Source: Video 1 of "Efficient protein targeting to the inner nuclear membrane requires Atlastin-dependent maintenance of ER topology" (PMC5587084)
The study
The authors ask what newly made membrane proteins need in order to travel from the endoplasmic reticulum (ER) to the inner nuclear membrane in cultured human cells. Part of the work tests whether nucleotides and their hydrolysis matter for the ER itself.

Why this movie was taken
It is the control for injection of GTPγS, a GTP analogue that cannot be hydrolysed, which is shown in a companion movie. A live U2OS cell expressing GFP-KDEL (GFP targeted to the ER lumen, so bright signal is the inside of the ER) was microinjected in the cytoplasm with 10 mM GTP plus a far-red fluorescent dextran marking injected cells. The frames are one greyscale panel, apparently GFP only, of the peripheral ER network. Spinning disk microscope, 100x objective, 1 frame per s for 1 min, filmed about 5 to 15 min after injection. The printed clock runs from 0 to 60 s. Field 10 × 10 µm; played at 4 frames/s.

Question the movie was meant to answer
How does the peripheral ER network behave over one minute in a cell injected with GTP?

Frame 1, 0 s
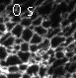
The peripheral ER is one continuous membrane compartment spread through the thin outer cytoplasm, and GFP-KDEL fills its lumen, so the signal reports where luminal volume lies. From other work, reticulons and REEPs keep tubules highly curved, while motors and growing microtubule tips pull out new ones. Atlastin, a membrane-anchored GTPase, tethers and fuses tubules into three-way junctions, which lunapark is thought to stabilise. Junction sliding and tubule retraction close polygons, so the mesh persists only while fusion balances loss. Because atlastin and the Rabs that act on the ER need GTP hydrolysis, GTPγS could stall this balance; in frog egg extracts it disassembles a formed network [PMC5021524]. This GTP-injected cell shows what injection and extra nucleotide do when hydrolysis remains possible.

Some 5 to 15 minutes after injection, the ER is still a well-connected network: slender tubules meet mostly at three-way junctions and enclose polygons of cytoplasm from a few hundred nanometres to about 2 µm across. Lumen is concentrated at some junctions and in brighter patches, probably small sheets or tubule clusters too tight to resolve. The network has not broken into vesicles, so injection has not grossly disrupted it. One tubule in the close-up appears to end freely inside a polygon, possibly growing or retracting; a still cannot show whether the network is moving.

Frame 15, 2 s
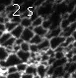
The ER network is in motion: within two seconds tubules bend, straighten and slide while most polygons keep their neighbours. A roughly square polygon becomes rounder as its lower tubule bows into the next polygon. Lumen at the adjoining junction stretches into a wedge at 1 s and then gathers again, so junction shape and luminal volume adjust within a second. Below the bright strand, one polygon narrows by a few tenths of a micrometre as its side tubule shifts. A hazy polygon also clears beside the denser ER, perhaps because a fast or out-of-focus tubule moved to its edge.

Membrane tension, thermal fluctuation and motor pulling could all contribute; these images cannot separate them. I see no unambiguous fusion or polygon closure. The diagonal tubule that seems to end just short of the bright strand neither clearly grows nor retracts, and may be joined by a thin, dim stretch. GTP injection has therefore not frozen the network, though this motion alone does not show atlastin activity.

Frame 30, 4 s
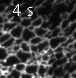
The GTP-injected cell keeps remodelling its ER, and some changes now build over successive seconds. Just below the bright strand, a polygon about 1 µm wide shrinks at 3 s to a small gap by 4 s while the polygon beneath it widens. This looks like the junction sliding that precedes polygon closure, though a small gap remains. Higher up, a triangular polygon flattens into a lens as its upper junction slides down.

A short tubule also projects from the dense ER. At 3 s it seems to almost bridge the neighbouring polygon, but at 4 s it is a stub, so I cannot tell attempted fusion from a passing, partly out-of-focus tubule. The bowed tubule straightens again, consistent with tension across a flexible network. The diagonal tubule reaches the bright strand at 3 s, favouring a continuous, thin connection over a free end. The brightest junction dims, probably through luminal redistribution or a focus shift.

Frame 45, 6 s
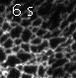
The GTP-injected cell's ER is now changing its connectivity as well as its shape. Near the centre, the right-hand junction of the lens-shaped polygon slides about half a micrometre along its neighbouring tubule, mostly by 5 s, and the polygon below expands into the space. The stub beneath it has shortened, so the possible bridge seen earlier did not last.

Two polygons also appear to be subdivided. A thin tubule cuts off the peaked corner of one at 5 s and remains at 6 s; another, hazy at 5 s, clearly crosses a larger polygon at 6 s. Tubule extension followed by fusion, probably through atlastin, would produce this, but junction sliding or a tubule entering focus could too. Meanwhile, a dense patch beside the bright strand opens a distinct hole that enlarges over both seconds, favouring a tight tubule cluster or perforated sheet there. The network thus appears to gain polygons while continuing to slide.

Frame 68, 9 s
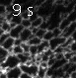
The GTP-injected cell now completes what looks like a polygon closure. The small triangle at the end of the bright strand narrows at 7 s, and by 9 s its two sides have become one tubule running from a single bright junction. The larger polygon beside it takes over the vacated space. Junction sliding, with the sides zipping together, would remove a loop in this way without breaking the network; a nearly collapsed gap below the resolution limit remains possible.

Nearby, the small peaked compartment formed at 5 s is lost by 7 s, so that subdivision was short-lived. Its wall stays as a tubule whose lower junction slides roughly 0.4 µm along its neighbour by 9 s. By contrast, a cross-tubule above the centre still separates two polygons.

The bright plate above the closing triangle thins into a branched junction at 7 s, then broadens into a hazy patch as an adjoining small hole fills, perhaps as tubules crowd together or a tiny sheet forms. Loops are thus being lost as well as gained, as expected of ongoing turnover.

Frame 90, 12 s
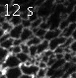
The GTP-injected cell's ER simplifies parts of its mesh over these three seconds, while a new opening appears elsewhere. In the upper network, a small gap separates a dense luminal patch from a diagonal tubule at 9 and 10 s. The patch stretches toward the tubule by 11 s, and by 12 s they form one broad, hazy band. The small loop has probably zipped closed, or tubules have crowded below resolution; the polygon beneath becomes rounder, as a change in tension would cause.

Near the centre, a tiny ring beside the bright strand collapses into a smooth, continuous strand. To its upper right, the wall between two polygons disappears, leaving one wider space. Sliding or retraction could explain this, as could a tubule leaving focus.

In the denser ER, a cluttered patch opens by 11 s into a clear ring that persists at 12 s, consistent with a perforated sheet or a loosening tubule cluster. A nearby strand thickens abruptly at 12 s, probably as lumen or neighbouring membrane gathers there.

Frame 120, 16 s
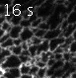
The GTP-injected cell keeps redistributing lumen and remaking connections in its ER. The strand that thickened at 12 s slims steadily and is much dimmer by 16 s, so that swelling was transient, probably because lumen drained into the connected network, although focus could contribute.

Below the bright junction, a thin tubule crosses a wide polygon at 15 s and remains at 16 s, leaving two. Tubule extension and fusion, probably by atlastin, would do this; a tubule sliding or entering focus is also possible. In the polygons above, a connecting tubule loses its visible upper link at 14 s, leaving a bright swelling, then spans the gap again by 16 s. It may have detached and reconnected, or merely thinned.

The ring beside the bright junction fills in at 14 s, then reopens smaller at 16 s, while a hazy patch higher up resolves into tiny holes. Such reversals suggest a shifting tubule cluster or perforated sheet, and warn that some apparent closures are only crowding below resolution.

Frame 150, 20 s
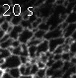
The GTP-injected cell's ER loses a connection here. Above the large polygon beside the bright junction, a tubule separating smaller polygons develops a forked lower end at 17 s. Its lower links fade, and by 20 s it hangs as a blunt, bright stub in a wider space. Detachment and recoil would leave lumen gathered at such a tip, although an invisibly thin link may remain.

Around the large polygon, junctions slide together into a bright crossing by 18 to 19 s, then the upper edge flattens by 20 s. At its far side, a bright strand curls into a small loop. Below the bright junction, a faint tubule divides a polygon at 20 s, too recent to call a stable fusion.

The ring beside that junction enlarges at 18 s before narrowing again, supporting a labile cluster or perforated sheet. Nearer the centre, a luminal swelling spreads into a smoother strand while tiny holes beside it give way to a lens-shaped opening. The network stays connected as local links turn over.

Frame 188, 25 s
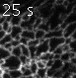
The GTP-injected cell now gives its clearest example of a new ER connection forming. The blunt stub left hanging at 20 s stays bright and free-ended through 21 and 22 s, then slims and reaches the tubule below at 23 s. By 24 s that tubule is pulled up into a peak at the contact, and the link still holds at 25 s. A tether under tension explains the kink. Atlastin-driven fusion is likely, and the stub's stored lumen probably spread along it or into its new partner; GFP-KDEL cannot prove luminal continuity. Beside it, two tubules zip together by 22 s, and the roof and side wall become one smooth arch.

Toward the cell edge, the diamond-shaped polygon flattens into a rectangle as its side wall shortens and turns upright, while its neighbour rounds up. This resembles junction sliding toward a lower-tension geometry. The dense central cluster also loosens into distinct holes by 23 to 25 s. A lost link can thus be replaced within seconds.

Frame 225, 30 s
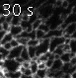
The GTP-injected cell's ER rearranges junctions around its newest connection, and that connection holds. The tubule that linked up at 23 s still spans the arch at 30 s, having tilted as its neighbours moved. Surviving this pull favours true fusion over passing contact.

Beside it, a small triangular loop narrows at 26 s and is filled by 27 s; the merged strand then thins into a single tubule by 29 s. The junction below it meanwhile slides steadily, by roughly 0.8 µm, toward the curled bright strand, enlarging the adjoining polygon. Zipping and sliding under tension would explain both.

The large polygon's roof becomes uneven at 29 to 30 s, with a bright swelling between faint stretches, suggesting thinning or an impending break. Its floor tubules also fade from 28 s, through detachment or defocus. Higher up, a small ring is lost and a hazy patch forms nearby, probably crowded tubules or a small sheet.

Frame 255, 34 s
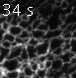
The GTP-injected cell's ER thins and refills tubule walls within about three seconds. Beneath the arch, the outer side wall of the polygon that sits above the large lower polygon gathers its lumen into a bright, blunt swelling at 32 s. The stretch between this swelling and the bright junction below dims by about a quarter, but stays about five times brighter than the cytoplasm beside it. By 34 s the swelling has spread into a smoother tubule, although its lower stretch is still thin. Local narrowing that displaces lumen would explain this better than a clean break and atlastin-driven refusion, which remain possible. Toward the cell edge, another wall fades near its top at 33 s and is continuous again at 34 s; defocus could contribute to both.

The roof of the large lower polygon, which looked close to breaking at 30 s, becomes a continuous thin tubule from 31 s, so its beading was probably lumen redistribution or a focus change. The connection made at 23 s still meets it at a three-way junction, now about 11 s old, strengthening the case for true fusion.

Nearer the centre, a cross-tubule tilts at 32 s and then disappears from its old position, leaving a wider polygon. Sliding, retraction or defocus could account for this.

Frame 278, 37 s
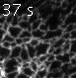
The GTP-injected cell's ER replaces some large, simple meshes with smaller ones this time. Toward the cell edge, the floor tubules of one large polygon shift upward and by 37 s have narrowed it into a slanting slot with just under 60% of its area at 34 s, while a small loop beside the bright junction at its corner becomes distinct by 36 s and persists. Junction sliding with a new fusion could build this loop, though tubules entering focus could too. The bright junction itself lengthens and its peak dims slightly, as lumen probably spreads along its tubules.

Nearby, a bright strand just under the roof merges with it by 36 s, consistent with zipping. Higher up, an arched tubule loses its crown between 36 and 37 s, leaving an upright tubule with a blunt upper end; detachment or defocus could explain that.

The round polygon near the cell edge becomes angular from 35 s, its right wall straightening toward the lower junction, as changing tension would produce. In the dense centre, clear rings give way to a tangle, again suggesting a labile tubule cluster or perforated sheet.

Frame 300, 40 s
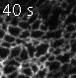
The GTP-injected cell's ER extends a new tubule here. In the densest ER, a short spike on the bright junction points into a large polygon at 37 and 38 s. By 39 s a thin strand reaches about 1.5 µm, almost to the opposite wall, and at 40 s a faint but complete strand divides the space in two. A visible precursor favours outgrowth, probably along a microtubule, over a tubule merely drifting into focus, and growing ER tubules elsewhere advance at about 1 µm per second [PMC11494354]. Atlastin-driven fusion could follow, but a dim link seen for one second does not prove it.

Higher up, the upright tubule left blunt at 37 s rejoins its neighbours, so its earlier break was reversible or a focus effect. To its right, a blunt, bright-tipped tubule seems to reach the strand below by 38 s, though its lower end is faint at 40 s.

In the upper network, a crossing of straight tubules broadens into a triangular wedge by 39 to 40 s, perhaps a tiny sheet or nearly closed loop, as the polygon below rounds up. The small central ring fills with haze.

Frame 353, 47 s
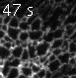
The GTP-injected cell's ER breaks and rebuilds links quickly. The strand that crossed the large polygon beside the bright junction at 40 s is only a spike at 41 s; it lengthens again from 44 s and faintly reaches the far wall by 46 s. At 47 s its tip falls short, but the polygon's slanting floor tubule now joins it part-way along, its junction having slid roughly 0.9 µm in a second. Failed tethering, renewed outgrowth and zipping under tension are likely, although defocus could contribute. Just above, the wall of the small loop loses its far end by 44 s, and its remaining stub is gone by 45 s. Detachment and retraction would merge the two polygons like this.

Near the centre, a blunt upright spike approaches a point on the opposite roof at 41 s, and a wall divides that polygon at 42 and 43 s. Its upper part dims at 44 to 45 s and strengthens again at 46 to 47 s, so any fusion there is uncertain.

The connection formed at 23 s thins near its top at 42 s, then meets the arch's side wall, and by 47 s a short crossbar separates their junctions; the original fusion may not have survived unbroken. In the upper network, the wedge resolves into a tubule above a nearly circular polygon, consistent with tension relaxation.

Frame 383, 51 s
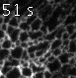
The GTP-injected cell's ER swaps one internal wall for another here. Near the centre, the upright wall between two large polygons already carried a bright, uneven swelling at 47 s. By 49 s a thin tubule runs across near the wall's upper end, where the wall's link to the roof is fading; that link is gone by 50 s. At 51 s one long, slanting polygon lies above two smaller ones. Outgrowth and probable atlastin-driven fusion, with detachment of the old wall, would explain this; a junction sliding along its neighbours could produce the same exchange.

Higher up, a hazy patch resolves into a junction bearing a short, blunt spike and a long, smooth tubule toward the thinner cytoplasm. Whether the spike is growing, retracting or partly out of focus is unclear.

In the denser ER, lumen gathers along a diagonal strand, showing tiny holes at 50 s and a solid bar at 51 s, consistent with tubule crowding or a small perforated sheet, while the polygon beneath rounds up.

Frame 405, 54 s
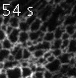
The GTP-injected cell's ER is still both dividing polygons and reshaping them. In the upper network a thin tubule cuts off one corner of a tall polygon by 52 s and remains at 54 s, as tubule bridging followed by fusion, probably atlastin-driven, would produce. In the denser ER, the narrow wedge between two converging tubules opens at 52 s into a broad polygon whose shared wall stands upright. Sliding junctions would do this, although tubule exchange between frames is possible. A faint strand also crosses the neighbouring polygon at 53 to 54 s; its contact is too new and dim to call fused.

Beside it, a small ring collapses into a branched strand. Below, the strand that had grown from the bright junction merges with the slanting tubule beneath it by 52 to 53 s, as zipping would do; lumen spreads along the single roof they form, and the polygon underneath becomes squarer. The bar of lumen seen at 51 s stays bright through 54 s, so that gathering lasts at least three seconds. Toward the cell edge, a new side wall closes off a rounded polygon by 54 s, but the blunt spike above it still makes no clear connection.

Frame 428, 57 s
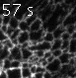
The GTP-injected cell's ER is still adding and losing internal walls late in the minute. The faint strand that crossed a polygon in the denser ER at 54 s dims at 55 s and is gone by 56 s, so it was probably a failed contact or a tubule passing through focus. Below it, a long, slot-shaped polygon acquires a hazy wall at 56 s that clearly divides it by 57 s. Tubule bridging with atlastin-driven fusion would do this, though one second cannot establish stability.

Just above, a perforated patch condenses into one bright junction at 55 s, consistent with zipping. The clear polygon beside it then fills with fine strands, and its lower wall kinks toward that junction by 57 s, as crowding tubules under local tension might produce.

The wavy roof of the squarish polygon straightens as its lumen gathers, then spreads into a bar. Toward the cell edge, a tubule becomes long and smooth, probably through tension or focus.

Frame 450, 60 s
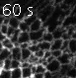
The GTP-injected cell's ER is still remodelling when the minute ends. In the upper part of the denser ER, a bright diagonal strand and a tangled patch beside it reorganise by 58 s into a clear diamond-shaped loop that persists at 60 s, as sliding junctions or a loosening cluster would allow. Farther down, the squarish polygon stays open until 59 s. By 60 s an upright tubule meets the bright swelling on its roof, shrinking the polygon as the one beside it expands. Its old side wall had already leaned inward by about 0.2 µm at 59 s and lies about 0.5 µm farther on at 60 s, which favours a slide, though a new tubule may have replaced it.

In the upper network, two nearly parallel tubules converge by 58 s into a hazy, branched junction that holds, consistent with zipping or a tiny sheet.

Over the minute, links formed and vanished without obvious fragmentation. Cytoplasmic GTP injection therefore leaves a connected, dynamic ER, making injection alone an unlikely cause if GTPγS disrupts it. This movie cannot show whether extra GTP speeds remodelling.

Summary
The peripheral ER is a continuous membrane network, with GFP-KDEL marking its lumen. From other work, curvature proteins keep tubules narrow, motors and microtubule tips extend them, and atlastin uses GTP hydrolysis to fuse them, while membrane tension slides junctions and closes loops [PMC11494354].

In this GTP-injected cell, tubules bent and slid within 2 s. A small triangle apparently zipped closed by 9 s. A tubule lost its lower links between 17 and 20 s, leaving a blunt stub that reached its neighbour at 23 s and pulled it into a peak by 24 s. The link held past 30 s but thinned at 42 s. A spike at 37 to 38 s grew across a large polygon by 40 s, failed by 41 s and faintly spanned it again at 46 s; a neighbouring tubule then slid along it from 47 s and had merged with it by 53 s. Near the centre, a wall bridged another polygon at 42 s and was exchanged for a new one at 49 to 51 s. Loops were still reorganising at 58 to 60 s. Individual links turned over while the mesh persisted, as balanced gain and loss would produce.

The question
The peripheral ER stays a connected, polygonal network and remodels throughout the minute. The 0, 9, 30, 47 and 60 s frames all show a mesh without obvious fragmentation, but with many different polygons. Frames 20 to 25 s best show a new connection, 7 to 9 s a loop closing, and 37 to 46 s repeated bridging.

The movie answers the descriptive question clearly for this cell. After 20 s the ER pattern correlates with itself at 0.47 here, close to 0.45 in the study's RFP-expressing control cell, but far below 0.87 in its GTPγS-injected cell. Injection with GTP therefore does not freeze the ER. With one cell of each, and networks of different density, these values cannot show whether GTP alters the rate. Fusion is inferred, since single-plane luminal signal cannot exclude defocus or invisibly thin tubules. Mean signal also falls by about a quarter in the first 18 s, probably through bleaching or focus, so slow dimming there is not luminal loss.

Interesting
1. Dense patches switch within seconds between haze, tiny holes and clear rings or bars (5 to 6, 14 to 16, 49 to 51 s). They may be tight tubule clusters or perforated sheets that supply tubules; both occur in the periphery of COS-7 cells [PMC6314542]. The switching is fairly certain; the structure is not. Super-resolution imaging with a membrane marker, then electron microscopy of the same cell, could distinguish them.

2. Lumen gathers at blunt tips and in short-lived swellings (12 to 16, 20 to 23, 32 s). Recoil or local narrowing may displace luminal content; at 32 s the stretch beside the swelling thinned without going dark. Confidence is moderate, because focus also changes brightness. Fast volumetric imaging of luminal and membrane markers, with photoactivated GFP to test continuity, would help.

3. Toward the thinner cytoplasm, straight, roughly parallel strands recur from 0 to 60 s while most polygons elsewhere change more. Microtubules or actin bundles may align or anchor them. The alignment is clear; its cause, and whether the same tubules persist, are uncertain. Two-colour imaging of the cytoskeleton, followed by acute depolymerisation, would test this.

